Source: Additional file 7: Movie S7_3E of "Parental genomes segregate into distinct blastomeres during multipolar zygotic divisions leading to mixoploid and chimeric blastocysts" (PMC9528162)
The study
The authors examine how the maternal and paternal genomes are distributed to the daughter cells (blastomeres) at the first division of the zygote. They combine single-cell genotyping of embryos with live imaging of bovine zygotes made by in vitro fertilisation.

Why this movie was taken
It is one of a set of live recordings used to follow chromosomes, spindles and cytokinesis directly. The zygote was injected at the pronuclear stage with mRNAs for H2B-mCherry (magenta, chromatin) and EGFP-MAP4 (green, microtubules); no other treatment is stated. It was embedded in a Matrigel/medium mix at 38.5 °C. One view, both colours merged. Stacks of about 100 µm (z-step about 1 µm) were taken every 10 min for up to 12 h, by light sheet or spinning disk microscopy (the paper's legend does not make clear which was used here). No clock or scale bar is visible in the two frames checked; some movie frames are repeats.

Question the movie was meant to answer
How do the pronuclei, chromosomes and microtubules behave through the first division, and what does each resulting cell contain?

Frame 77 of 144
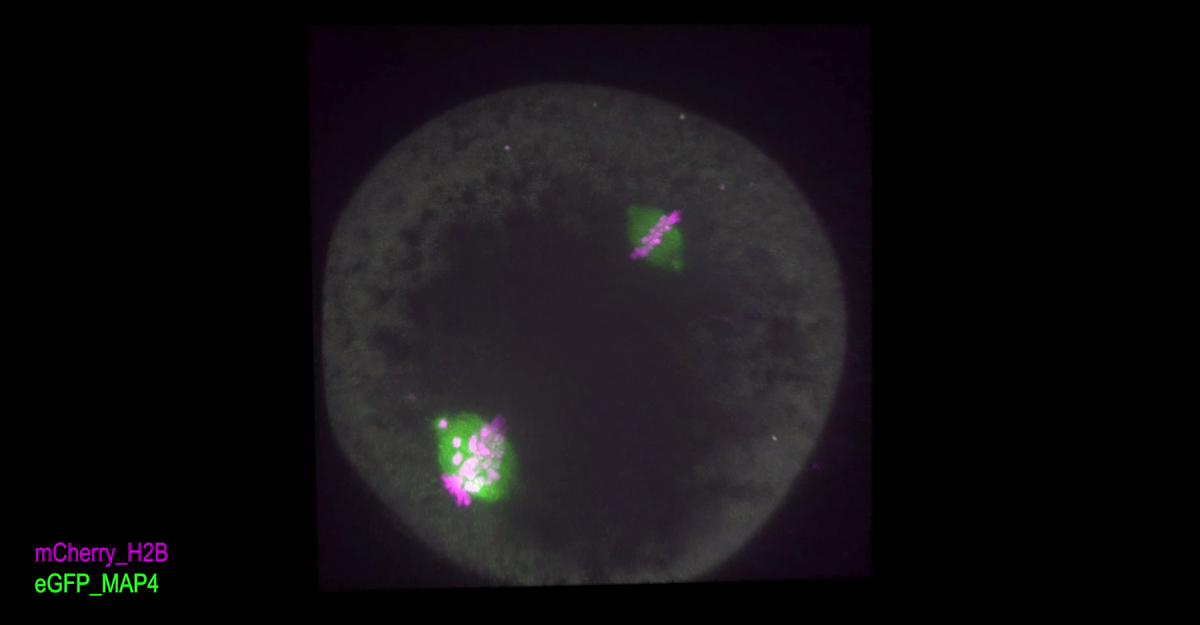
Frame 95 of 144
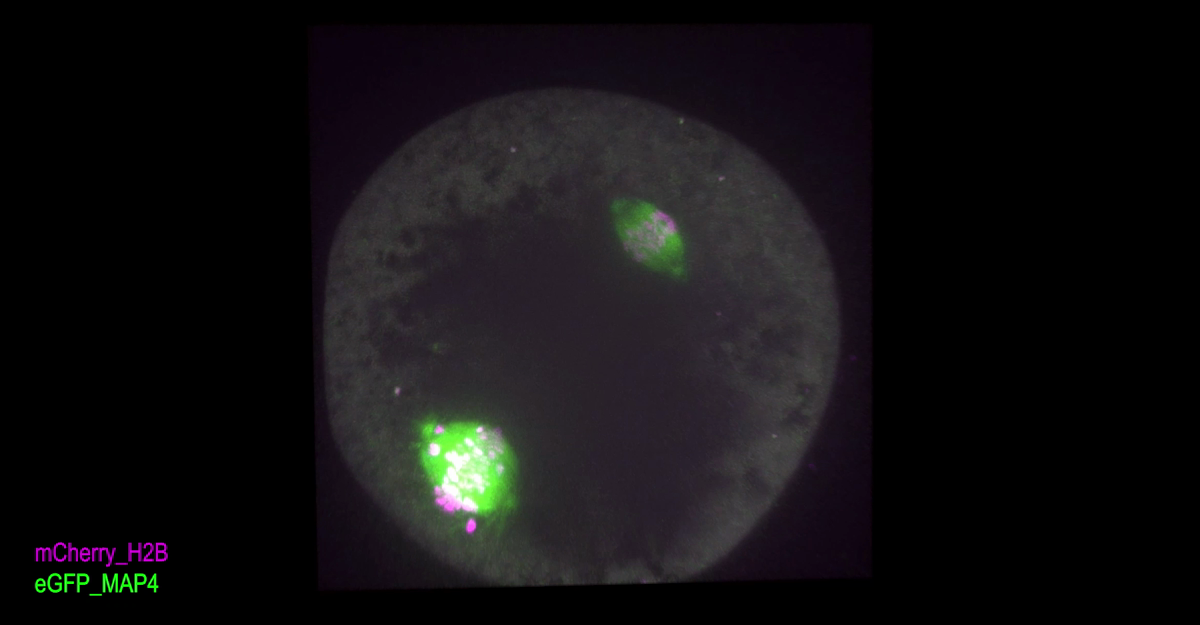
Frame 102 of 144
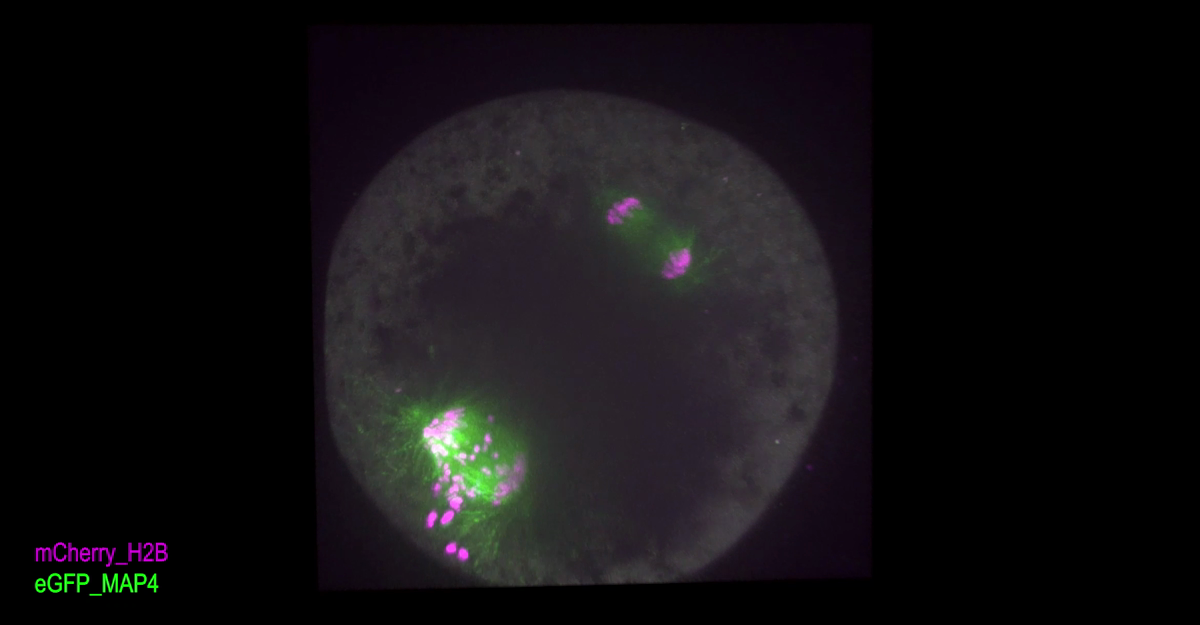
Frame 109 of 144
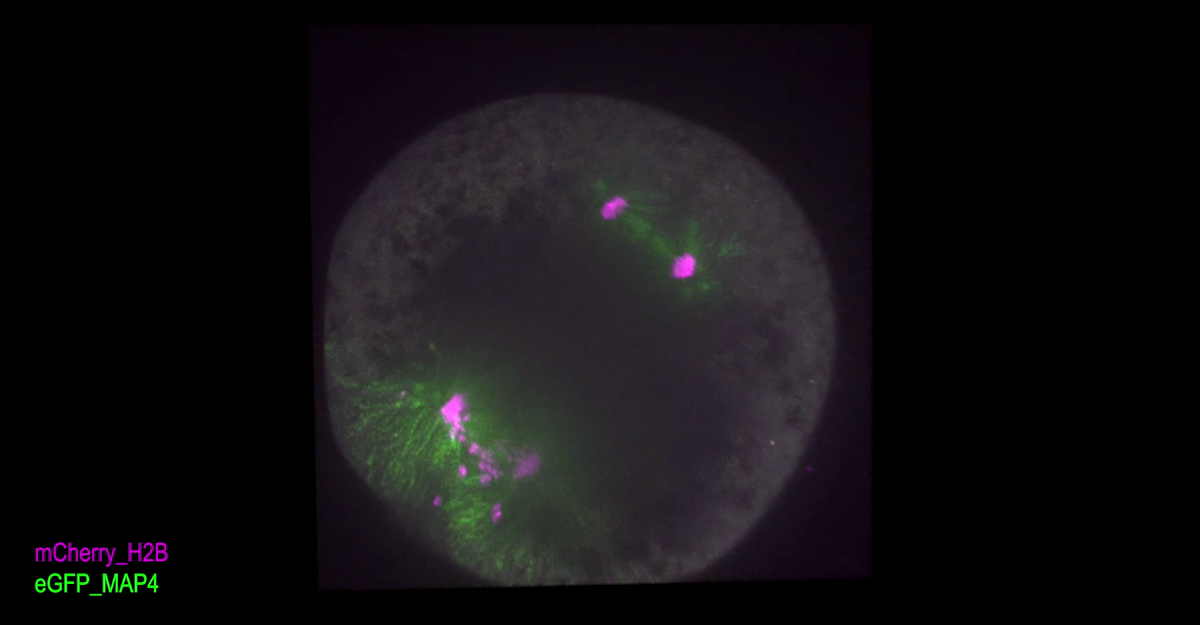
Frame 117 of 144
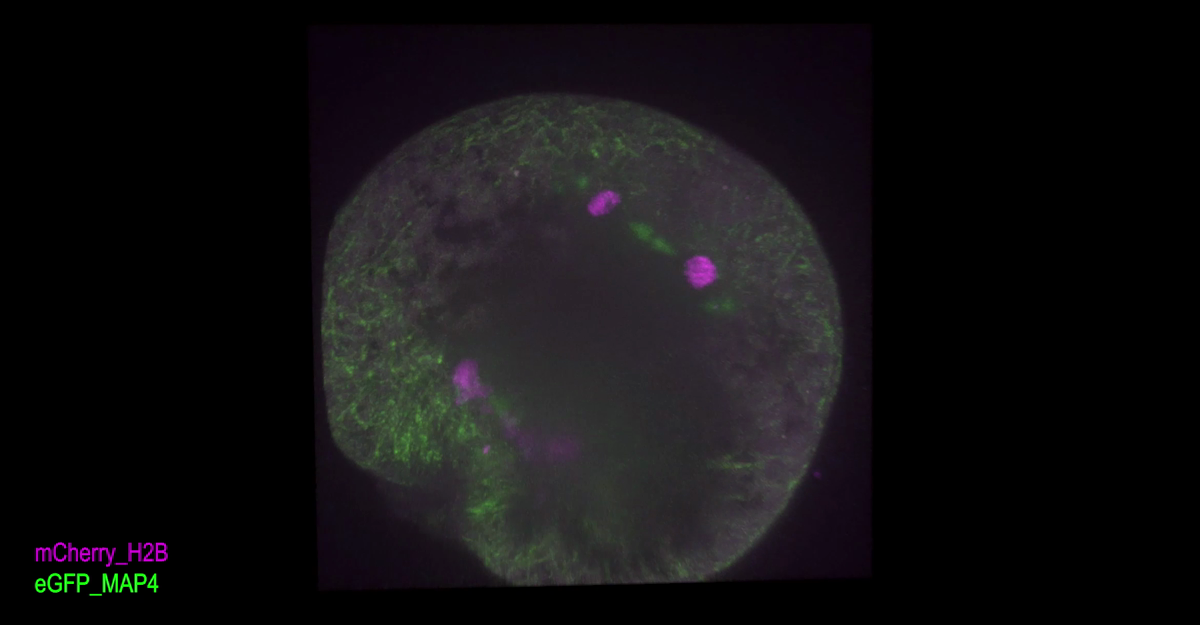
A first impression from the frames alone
Near-synchronous anaphase despite grossly misaligned cortical chromosomes. Seen: at frame 93 chromosomes lie at the outlying focus, at the cortical edge and just beyond the spindle. By frames 95-101 both spindles separate chromatin, within about one or two distinct images. Inference: an aligned spindle may have triggered its neighbour through a shared drop in Cdk1 activity, the checkpoint may be weak, or faulty attachments may have satisfied it. Having a well-aligned and a badly aligned spindle in one cytoplasm separates these ideas better than a single-spindle zygote can.

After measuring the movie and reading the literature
Two spindles split together despite stray chromosomes
In one cow zygote with three pronuclei, a tidy spindle and a messy spindle in the same cytoplasm both separated their chromosomes within about five to ten minutes of each other, although several chromosomes of the messy one were still out of line, one of them outside the bright spindle body.

What caused the joint division is untested: the movie has no kinetochore, cyclin or separase marker, no minute-scale sampling and no ablation. What follows is one embryo.

This cow zygote had three pronuclei and built two spindles in one cytoplasm: a small upper one holding one parental genome and a large, disordered lower one holding two. The first reader noticed that both began to separate together although the lower was far from aligned. That is real.

The movie has 40 distinct images. Matching the published stills suggests about 5 min between them, not the stated 10 (inference). The upper plate is tight until frame 94, widens at frames 95-98 and is two masses at 99-101. Lower chromatin spreads in the same images: 14.8, 18.8, 28.6 and 34.0 px along the axis, against 4.0, 8.5, 28.3 and 38.7 px above. Its first step barely exceeds earlier fluctuation, so lower onset is certain only at 99-101. Onsets agree within one to two images; order is unresolved.

Before onset the lower spindle had chromosomes at one pole, along its margin and below it. The body below is single at frames 89-96, elongated at 100 and two near-equal bodies at 103. If these are sister chromatids, cohesion was lost off the plate when both spindles divided. But the summed red of each half equals that of the parent; as the channel is clipped, two overlapping chromosomes remain possible. Some green also covers the body, so microtubule contact is not excluded.

A shared cytoplasmic signal is the simplest account. The idea that the aligned spindle triggers the other goes beyond the data. Weak checkpoint and falsely satisfied checkpoint cannot be told apart. Onset, near +85 min, was not later than in the bipolar control at +95 to +100 min, but each is one embryo. The upper plate stayed aligned for 25-30 min, so a partial delay is possible.

Of two scorable two-spindle embryos, one shows joint anaphase. In the other, S6_3D, the small spindle never divides, as the paper says. S5_3C could not be timed.

The paper marks the misaligned chromosomes, shows both spindles in anaphase at +90 min and suggests too little time to align. The passages found do not discuss the coincidence or the checkpoint. Joint anaphase of two spindles is known in fused mammalian cells, tolerance of unaligned chromosomes in early mouse embryos, and distant dual spindles in bovine zygotes. This is a new example of known behaviour; the splitting outlier is the one fresh detail.

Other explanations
1. Attached but misplaced chromosomes (polar, syntelic or merotelic) satisfy a working checkpoint: about 0.4, and compatible with a shared onset signal. Fits everything inside the spindle; for the outlying body thin microtubules may suffice (green above background). Not separable from a weak checkpoint here. 
2. The aligned spindle triggers its neighbour (first reader): about 0.15. No order is visible at 5 min sampling and a shared state needs no leader. 
3. Independent clocks that coincide: about 0.15. The paper gives a 20 min difference in pronuclear breakdown, yet onset agreed within 5-10 min; but bovine dual spindles can be asynchronous at later stages, S6_3D shows uncoupling, and one embryo cannot exclude chance. 
4. The outlying body was two overlapping chromosomes: about 0.3 for that body only. For: red does not halve (clipped). Against: single outline in three successive distinct images, then elongation, then two near-equal bodies at anaphase. 
5. Artefact (repeated frames, clipping, projection): under 0.05 for the joint onset. Repeats explain the apparent frame spread, not the change; clipping and projection do affect the spindle edge and depth.

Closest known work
Nearest opened: PMC6602339, which cites its authors' Heasley et al. 2017: both spindles in a fused mammalian cell enter anaphase synchronously, read as checkpoint complexes moving through the cytoplasm. Same: two spindles, one cytoplasm, joint onset. Differs: cultured cells, against one bovine zygote; Heasley 2017 itself was not opened. 
PMC10965688 (opened): mouse zygotes and 2-cell embryos have low kinetochore Mad1, early APC/C activity, and a checkpoint unable to postpone anaphase. Differs: mouse. 
PMC10889803 (review, opened): misaligned chromosomes do not delay anaphase in mouse morulae; but depletion of Mad2, Bub3 or BubR1 speeds the first mitosis, which speaks against a checkpoint that is wholly absent. 
PMC8563290 (opened): bovine zygotes with two distant, functional spindles, often asynchronous at breakdown and more rarely later. Same species and markers; the passages read show no aligned/disordered pair. 
PMC11199590 (opened): lagging chromosomes in 5/31 first mitoses of human embryos. 
PMC3123354 (not opened, abstract only): checkpoint parts regulate mitotic timing in mouse embryos. 
Left as new: only the single outlying body that becomes two in step with both spindles, in one embryo.

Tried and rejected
Timing by frame number was dropped for distinct images because of repeats. First view_frames crops missed the lower spindle because the overview sheets are cropped; replaced by checks. SD and object counts of the lower spindle were not used after image 30, when masses merge or leave the crop. MAP4 brightness differences were rejected because of clipping. The DNA-halving test on the outlying body failed to support a split (each daughter about equal to the clipped parent) and is uninformative. Synchrony was looked for in S5_3C (not scorable) and S6_3D (against). The earlier wording that a disordered spindle does not hold back its neighbour was dropped, because the upper plate waited 25-30 min.

